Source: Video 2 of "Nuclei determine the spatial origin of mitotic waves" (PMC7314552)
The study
The authors use cell-free cycling extracts of unfertilised Xenopus laevis eggs, which alternate between interphase and mitosis in vitro, to study how mitosis is coordinated over large distances. They vary nuclear density, nuclear import and container size.

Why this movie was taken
It compares containers of different size. Extract with added sperm chromatin (about 250 nuclei/µl for the tube series) was loaded into Teflon tubes, or placed as a thin droplet on Teflon-coated glass. Green is GFP-NLS, which nuclei import in interphase, making them bright; when the nuclear envelope breaks down in mitosis it is no longer localised to nuclei. Top: droplet about 1 mm wide. Below it, judging by the scale bars, tubes about 560, 300, 200 and 100 µm wide, from top to bottom. Each panel has its own clock in minutes, starting at 0; in the last frame they read 413 (droplet), 396 (widest tube) and 495 (other tubes). Scale bars 200 µm.

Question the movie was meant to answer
Where in each container do nuclei first disappear in each cycle, in what spatial order do the others follow, and does this differ with container width?

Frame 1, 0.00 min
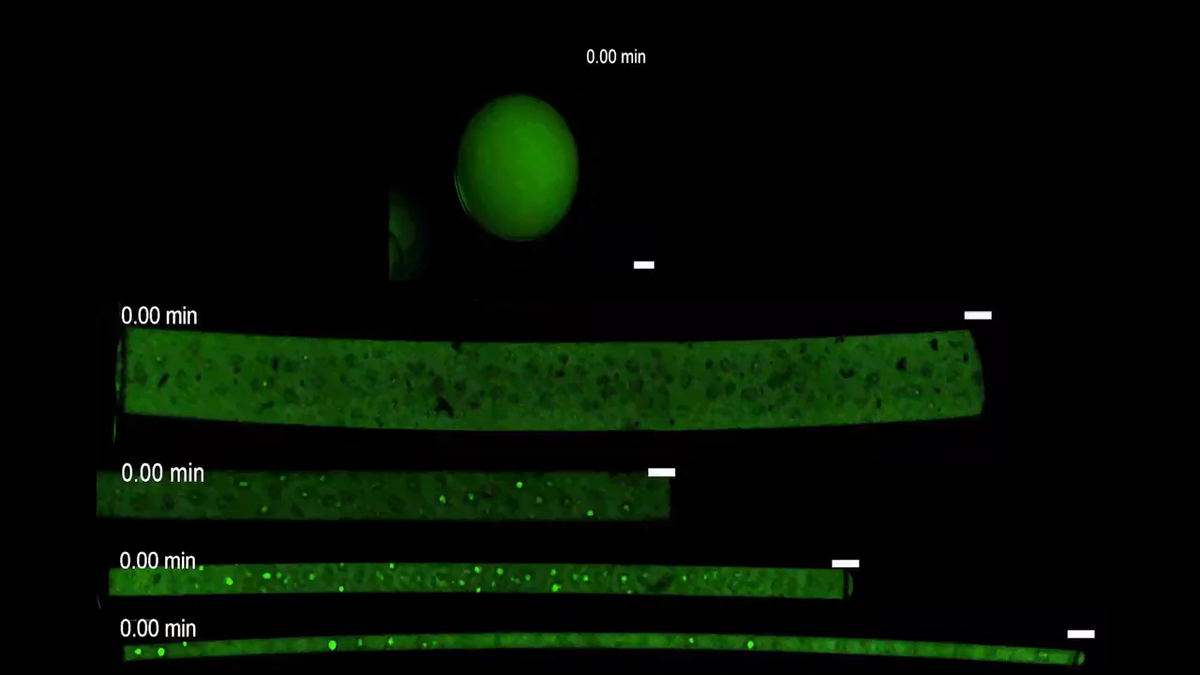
Each container holds undiluted frog egg cytoplasm without cell boundaries, in which added sperm chromatin builds nuclei. The cycle runs on cyclin B, which is made steadily and activates Cdk1; active Cdk1 drives mitosis and nuclear envelope breakdown, then switches on APC/C, which destroys cyclin and returns the extract to interphase. Since Cdk1 promotes its own activation and diffuses, mitosis can in principle spread from an early region to its neighbours much faster than diffusion alone would carry it. Nuclei also import and concentrate cell cycle regulators, so they may act as pacemakers. Changing container width tests whether geometry alters where mitosis starts and how it travels.

At this moment the containers are in different states. The droplet and the widest tube keep GFP-NLS almost entirely in the cytoplasm, so few or no nuclei are importing: they are either still assembling or in mitosis, which one frame cannot separate. The dark patches in the wide tube exclude GFP-NLS and are probably aggregated membrane or organelles. The three narrower tubes already contain importing interphase nuclei, scattered and unequal in brightness, most numerous in the 200 µm tube. As every panel has its own clock, these differences cannot yet be attributed to width.

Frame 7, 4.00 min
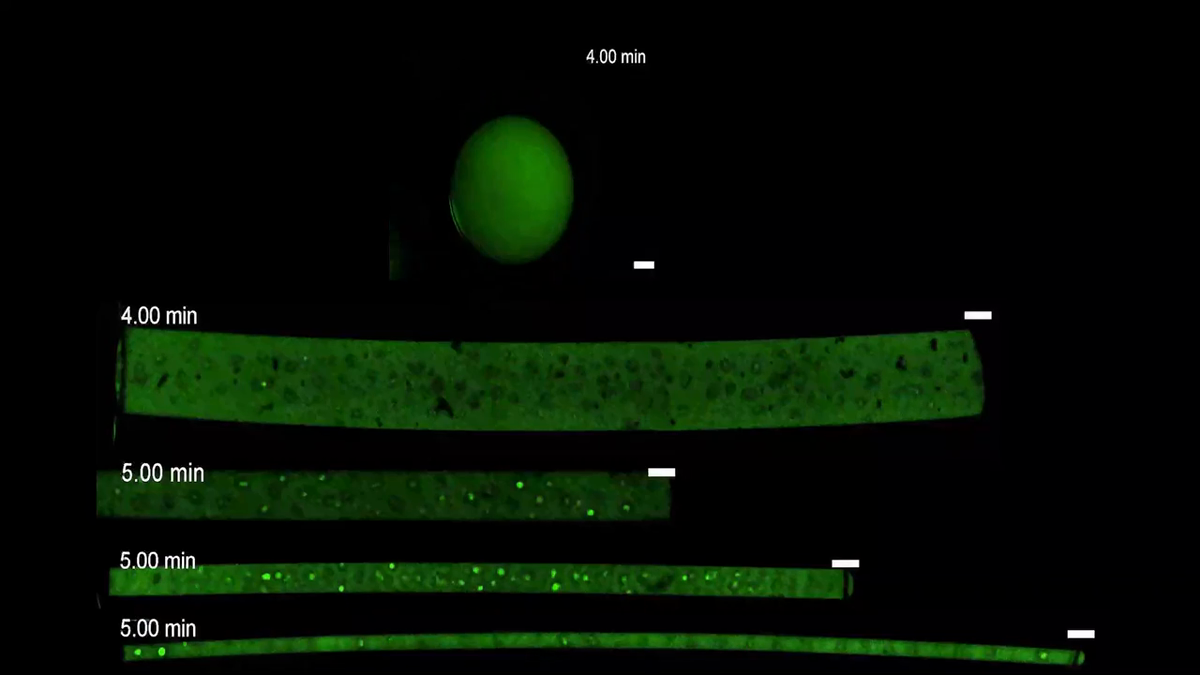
The narrowest tube shows the clearest change: several importing nuclei in its interior, including two of the brightest, have lost their GFP-NLS focus within 5 minutes, while the pair near one end still holds it and a nucleus near the other end has brightened. Envelope breakdown could release the protein this quickly, but so few nuclei could also have drifted out of focus, and the losses are too scattered to define a wave front.

The 200 and 300 µm tubes remain largely in interphase. Each has lost a few bright nuclei while others persist and some brighten, as expected if nuclei assembled and began importing at different times. Such unevenness is plausible in a first cycle, before neighbours are coordinated, though this is a guess.

In the widest tube one nucleus has brightened slightly, indicating import, but most of the cytoplasm still shows none. The droplet has shifted as a whole without resolvable nuclei. No width effect can be read yet.

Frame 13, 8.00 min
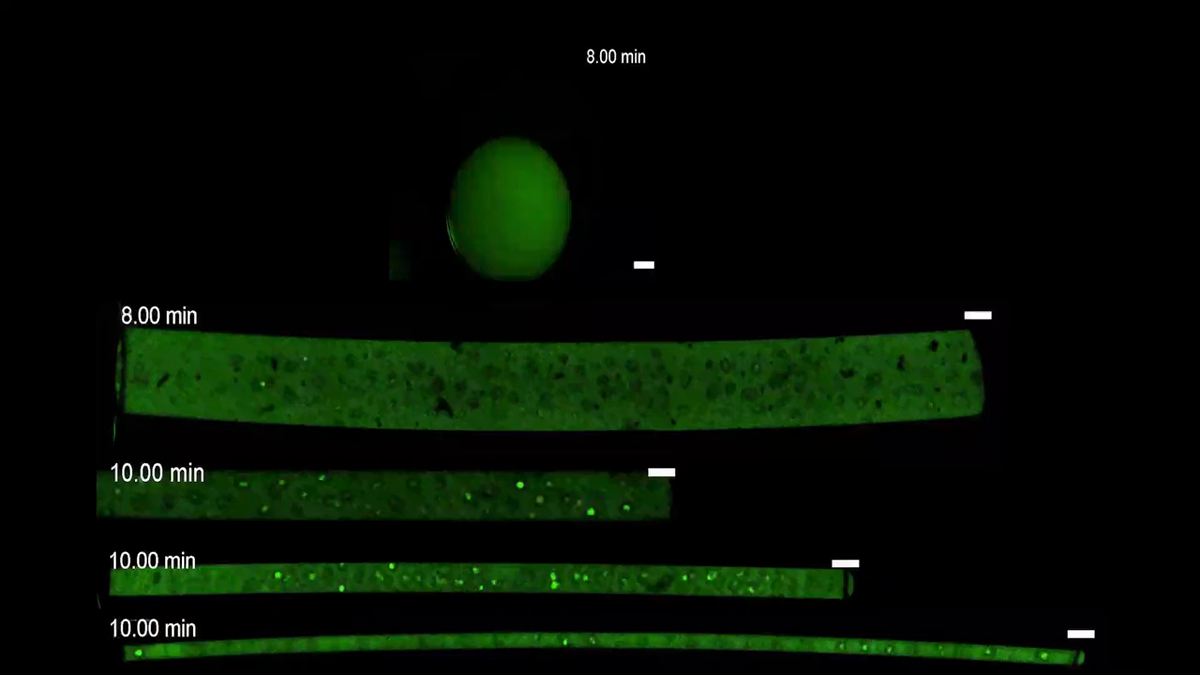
The narrowest tube is again the least settled. Near one end, one of the two bright nuclei has lost its GFP-NLS focus and the other has dimmed, while several nuclei have become visible along the stretch toward the opposite end, where only one was bright before. Opposite changes within 5 minutes could mean that one end is entering mitosis while the other builds up import. Nuclei moving through the focal plane would look the same, and the appearances strengthen that caution about the earlier losses. The order is too sparse to call a wave.

The 200 µm tube has lost part of the cluster in one half and a few nuclei elsewhere, but many remain bright, so breakdown, if that is the cause, is still piecemeal. The 300 µm tube keeps most of its importing nuclei and remains in interphase.

The widest tube is essentially unchanged, with almost no import. The droplet has only drifted further, still without resolvable nuclei, so its cycle phase is unreadable.

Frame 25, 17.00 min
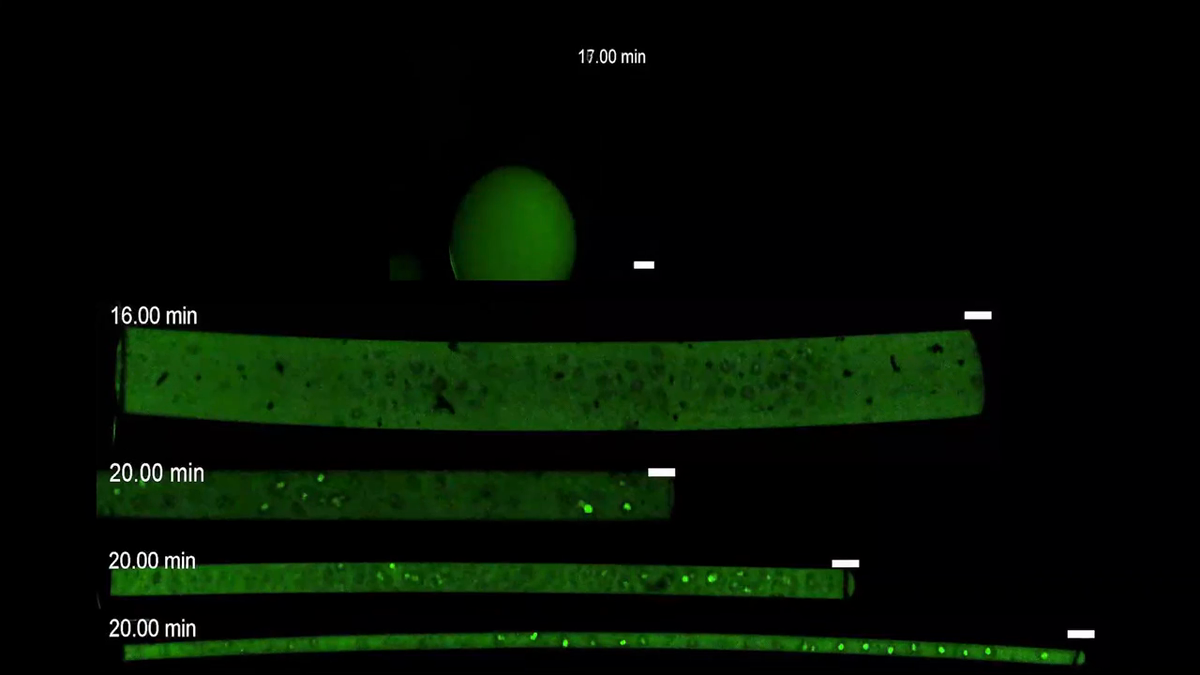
In the 200 and 300 µm tubes, neighbouring nuclei now lose GFP-NLS together, as expected if local Cdk1 activation is breaking down their envelopes. In the 300 µm tube the mid-tube nuclei disappear within about 5 minutes, while groups on either side persist. The 200 µm tube loses its central cluster and the nuclei nearest one end, leaving two importing groups. Such regional loss fits focal drift less well than the earlier piecemeal losses, but shows no clear travelling front.

The narrowest tube is doing the opposite over most of its length: nuclei in the middle and toward one end brighten into a nearly regular row as import builds up. The far end has lost its last bright nucleus. This strengthens the earlier reading of growing import over simple drift.

In the widest tube the lone importing nucleus is gone, and the dark patches fade mainly toward the ends. Organelle-rich territories may be dispersing there, as happens at mitosis in other extracts, though settling is possible. The droplet, still without resolvable nuclei, is drifting partly out of view.

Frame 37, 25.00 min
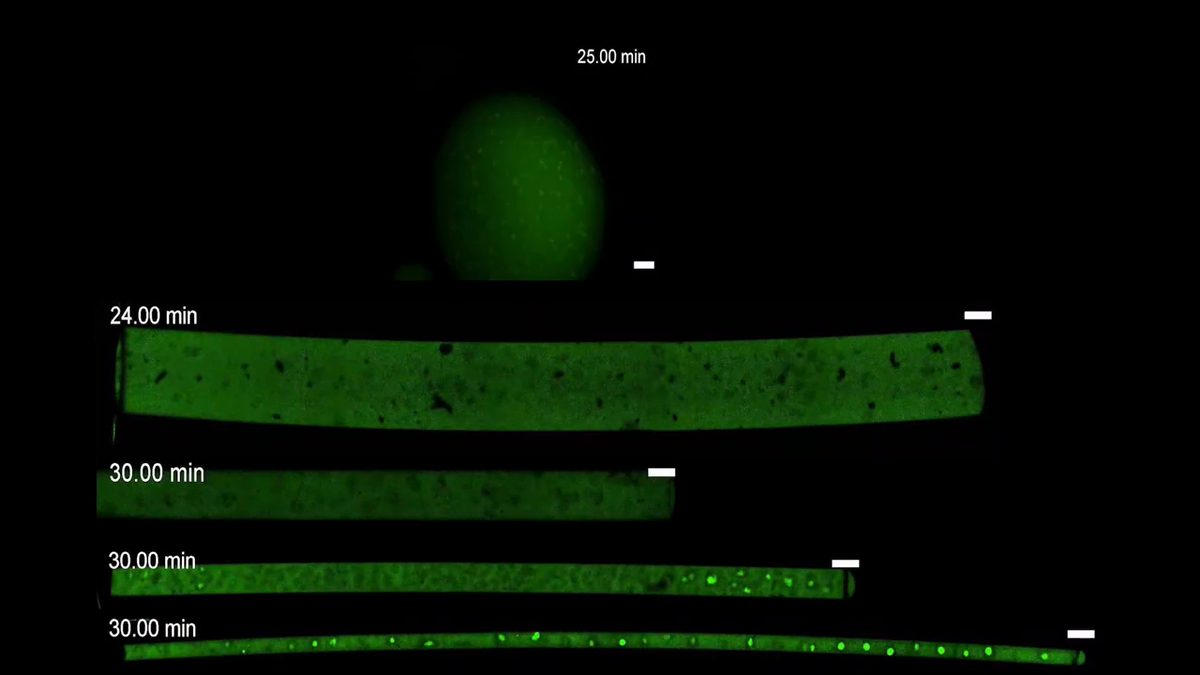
The 300 µm tube completes its nuclear breakdown. After the mid-tube loss, the nuclei toward the closed end shown lose GFP-NLS, then the last few on the other side follow within about 10 minutes. Cdk1 activity has probably passed threshold throughout the visible stretch, although this order does not define a wave speed.

In the 200 µm tube one importing group also breaks down, leaving only the group toward one end. Near the opposite end, which emptied early, small faint nuclei reappear, probably because cyclin has been destroyed and envelopes are re-forming. One tube may thus hold successive cycle phases.

The 100 µm tube remains largely in interphase, with more nuclei importing along the half that had few; one bright nucleus near mid-tube has just lost its GFP-NLS, a possible first sign of breakdown there.

In the widest tube the GFP-excluding patches vanish, lasting longest off-centre, while compact debris stays. This ordered loss favours mitotic dispersal over settling.

The droplet now shows many small importing nuclei, but its focus and position shifted abruptly, so import onset cannot be timed.

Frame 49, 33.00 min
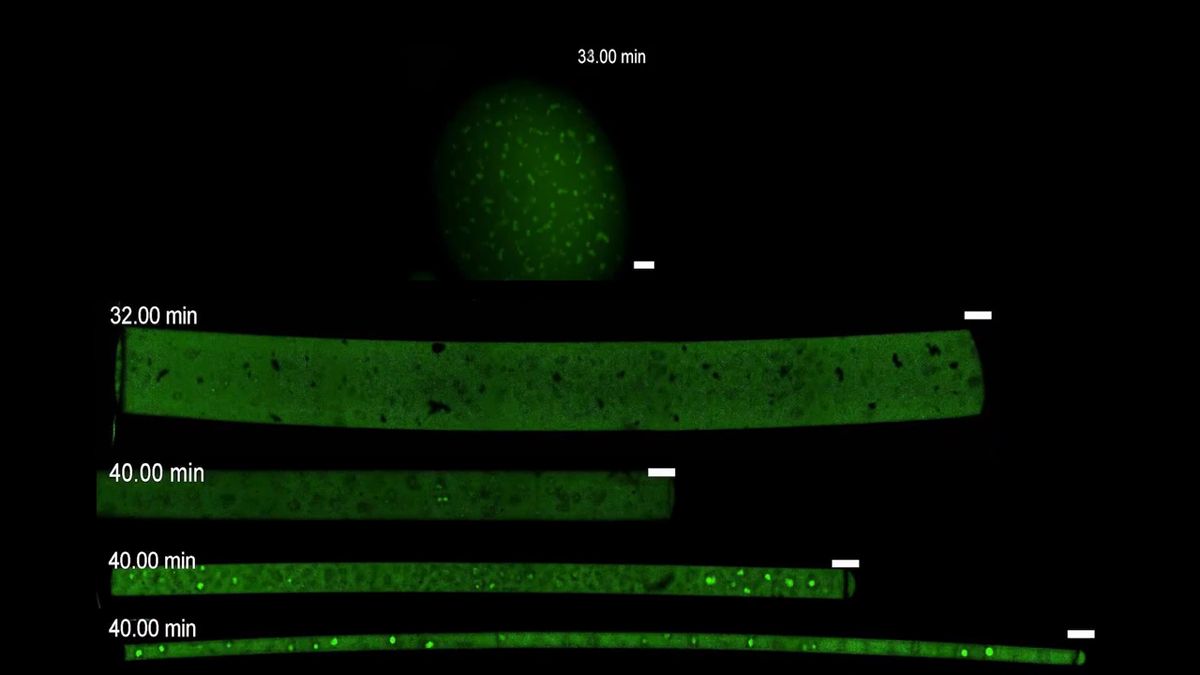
Import is restarting where nuclei broke down earlier. In the 300 µm tube, a small mid-tube cluster regains GFP-NLS in the region that lost it first. In the 200 µm tube, nuclei near the early-emptied end brighten and small ones reappear centrally, while the group near the other end has yet to break down. Cyclin destruction has probably lowered Cdk1 locally, so each region keeps its phase lead into the next interphase.

The 100 µm tube now enters mitosis from two interior sites. Near mid-tube, the neighbours on both sides of the first lost nucleus follow within 5-10 minutes. Toward one end, a run of three or more adjacent nuclei loses import within 5 minutes, then those next to it, leaving two bright. This fits Cdk1 activation spreading outward from each site, though few nuclei define it. Nuclei at the opposite end brighten.

In the widest tube, faint GFP-excluding patches re-form without visible import, strengthening the mitotic-dispersal reading. Droplet nuclei brighten together over 8 minutes as the surrounding cytoplasm dims, which fits real import, though focus may contribute.

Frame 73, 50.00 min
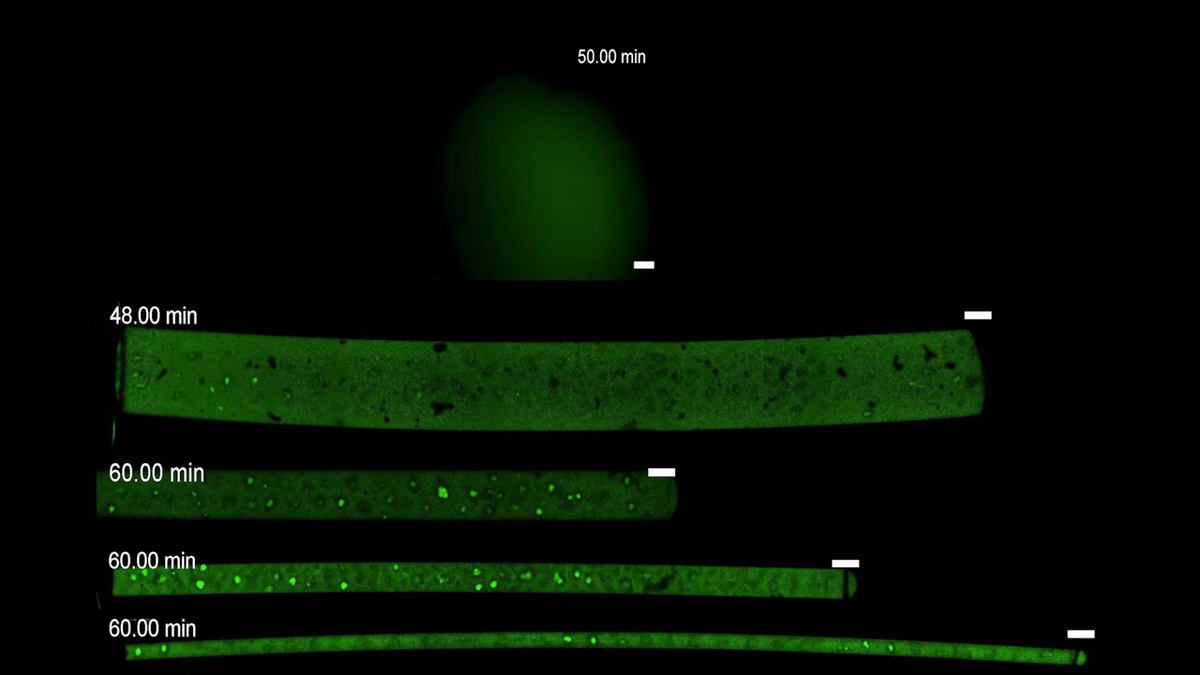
The droplet's nuclei have entered mitosis almost together. Nuclei thin out as the cytoplasm around them brightens within 4 minutes, more on one side, and none remain 5 minutes later or by the end. Release of GFP-NLS at envelope breakdown fits this better than focus loss, though focus may contribute. Sampling is too coarse to place an origin.

The 200 µm tube's late group finally breaks down over about 15 minutes, starting with its nucleus nearest mid-tube and finishing at two inside the group. Elsewhere its nuclei keep importing, so regional phase differences persist.

In the 100 µm tube, breakdown keeps spreading from its two interior sites: the flanking nuclei go by 45 minutes, those between the sites and most of the slower half by 55, leaving two at that far end. Import has already restarted at both early sites, so local Cdk1 has probably fallen there first.

The 300 µm tube re-enters interphase outward from its mid-tube cluster. In the widest tube, import begins near the ends, where patches faded first, probably because the ends lead in phase.

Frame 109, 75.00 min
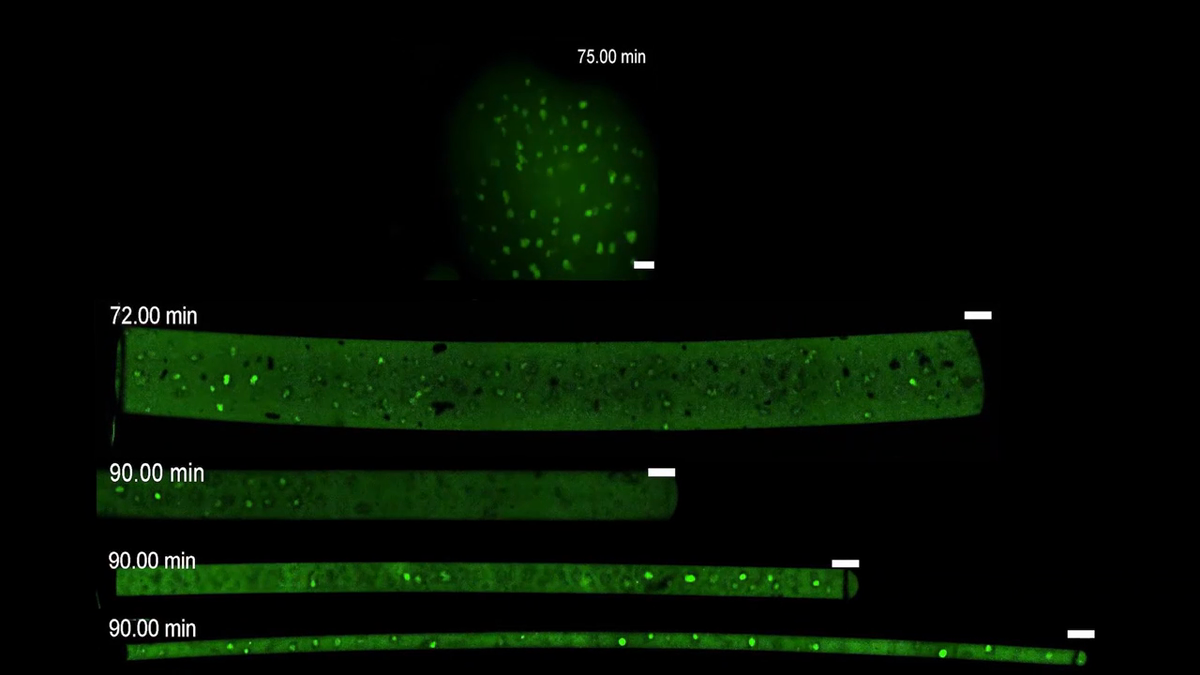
The cycle's spatial memory now shows in the next mitosis: regions that led before lead again. In the 200 µm tube, nuclei at the early-emptied end lose GFP-NLS first, and loss advances toward mid-tube over about 15 minutes. This fits spreading Cdk1 activation, though a few mid-tube nuclei lag. The nuclei at the late end are still importing strongly.

In the 300 µm tube, the mid-tube nuclei break down first, by 75 minutes, then the closed-end half by 80-85, while nuclei farther from that end keep importing.

The 100 µm tube also repeats its order. Import builds first and strongest at its two interior sites, and the brightest nucleus at each breaks down by 85 minutes, followed by a neighbour by 90. The slower half is still building import.

The widest tube remains in interphase. Nuclei appear inside GFP-excluding territories along its length, probably membranes gathered around them, with the brightest near the ends.

The droplet's nuclei reappear at 54 minutes and brighten together. By 75 minutes they thin around a hazier centre, possibly the start of breakdown there.

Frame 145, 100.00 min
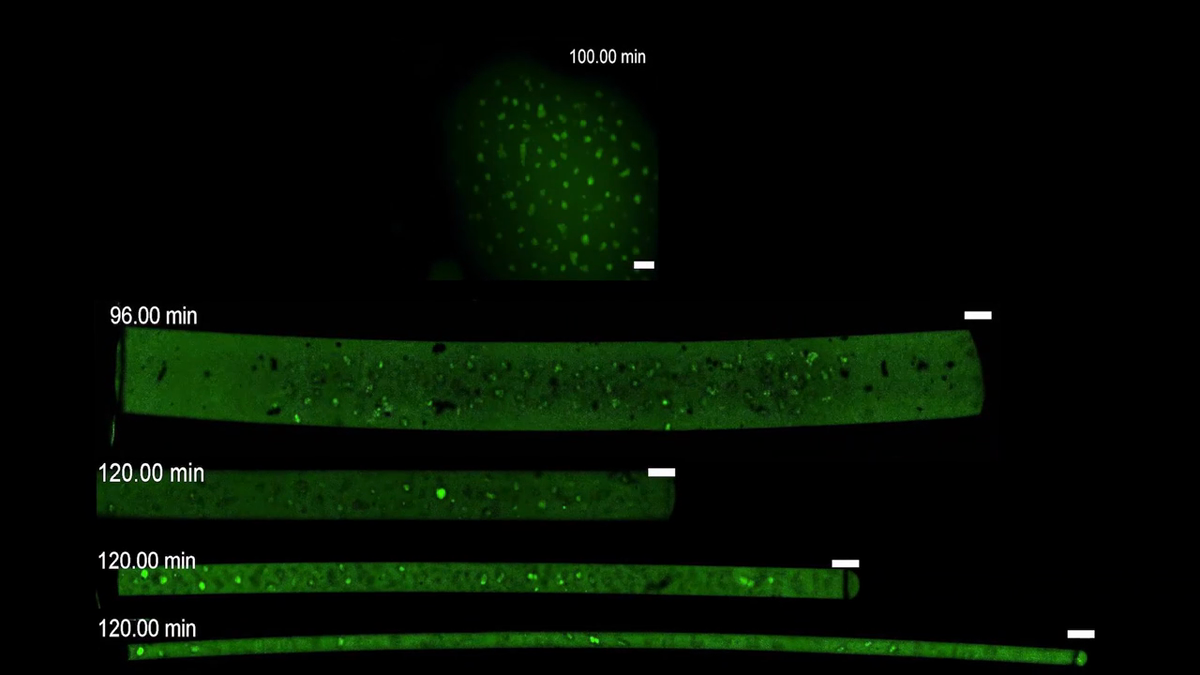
The widest tube now shows true mitotic waves, starting near both ends. The outermost nuclei lose GFP-NLS by 88 minutes on its clock, and breakdown moves inward at a very rough 100 µm/min at one end, leaving brighter, even cytoplasm by 96 minutes while mid-tube nuclei still import. A front this orderly fits self-promoting Cdk1 relaying from neighbour to neighbour, though a pre-existing timing gradient could contribute, and the ends, which led import, also lead mitosis.

The droplet does the reverse. Interior nuclei break down first and a few edge nuclei last until 79 minutes, confirming the central start suspected earlier. All have gone by 83 minutes and re-form nearly together from 92.

The 300 µm tube finishes breakdown by 100 minutes, as one mid-tube nucleus already imports ahead of the others. In the 200 µm tube, import spreads from the early end toward mid-tube while the late-end group breaks down piecemeal, its last nuclei dimming. In the 100 µm tube, breakdown spreads outward from the two interior sites over about 30 minutes and reaches the ends last; import resumes at the same sites from 110.

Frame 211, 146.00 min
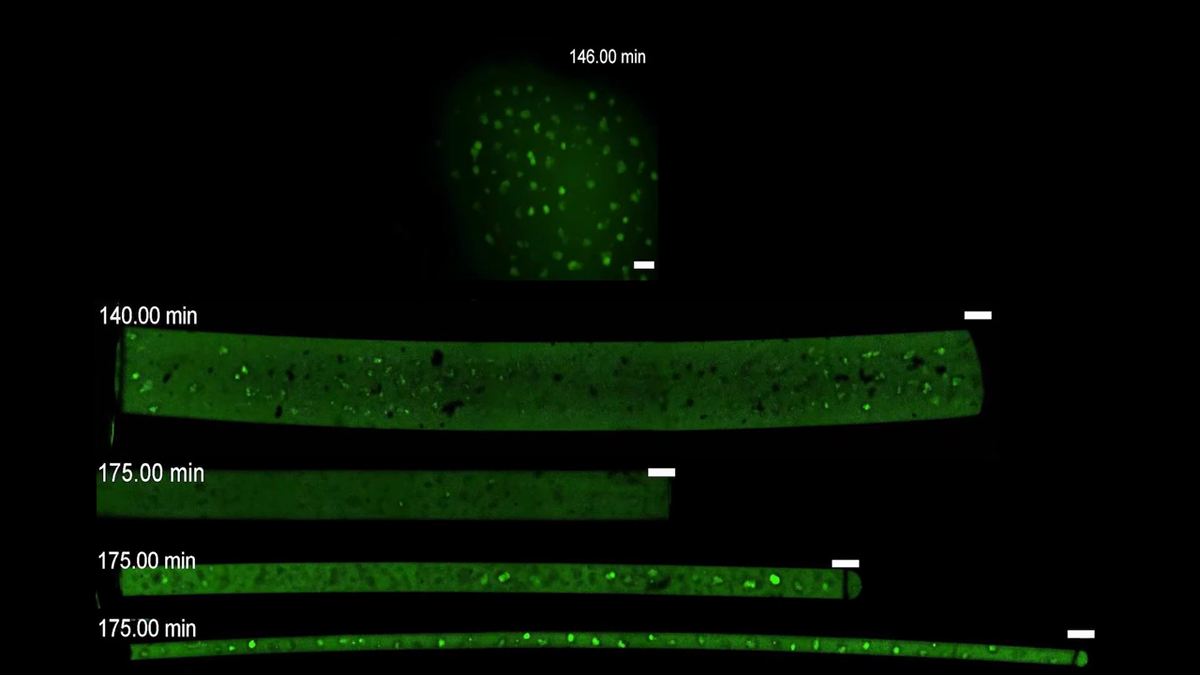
Mitotic waves now organise the containers. In the widest tube, breakdown from the two ends converges, and a third focus opens beside debris about a third of the way along, briefly isolating a group of nuclei at 100-104 minutes on its clock. The last nuclei lie off-centre and are gone by 124. Away from the fast first stretch, fronts move at roughly 60 µm/min, as mitotic trigger waves do in other extracts (PMC7755385). Import restarts at both ends by 116-120, before the fronts meet, and spreads inward.

In the 200 µm tube, breakdown advances from the early end past mid-tube over about 30 minutes, while the other half still imports, repeating the earlier sequence more cleanly.

The 300 µm tube keeps its mid-tube lead: the brightest nucleus there breaks down by 140 minutes, the closed-end half by 150, and a cluster on the other side by 165.

The 100 µm tube only builds import, into a regular row along its length.

Droplet nuclei again break down centre-first at 113 minutes, all gone by 121, then re-form; the centre thins again by 146, suggesting a 33–38 minute cycle.

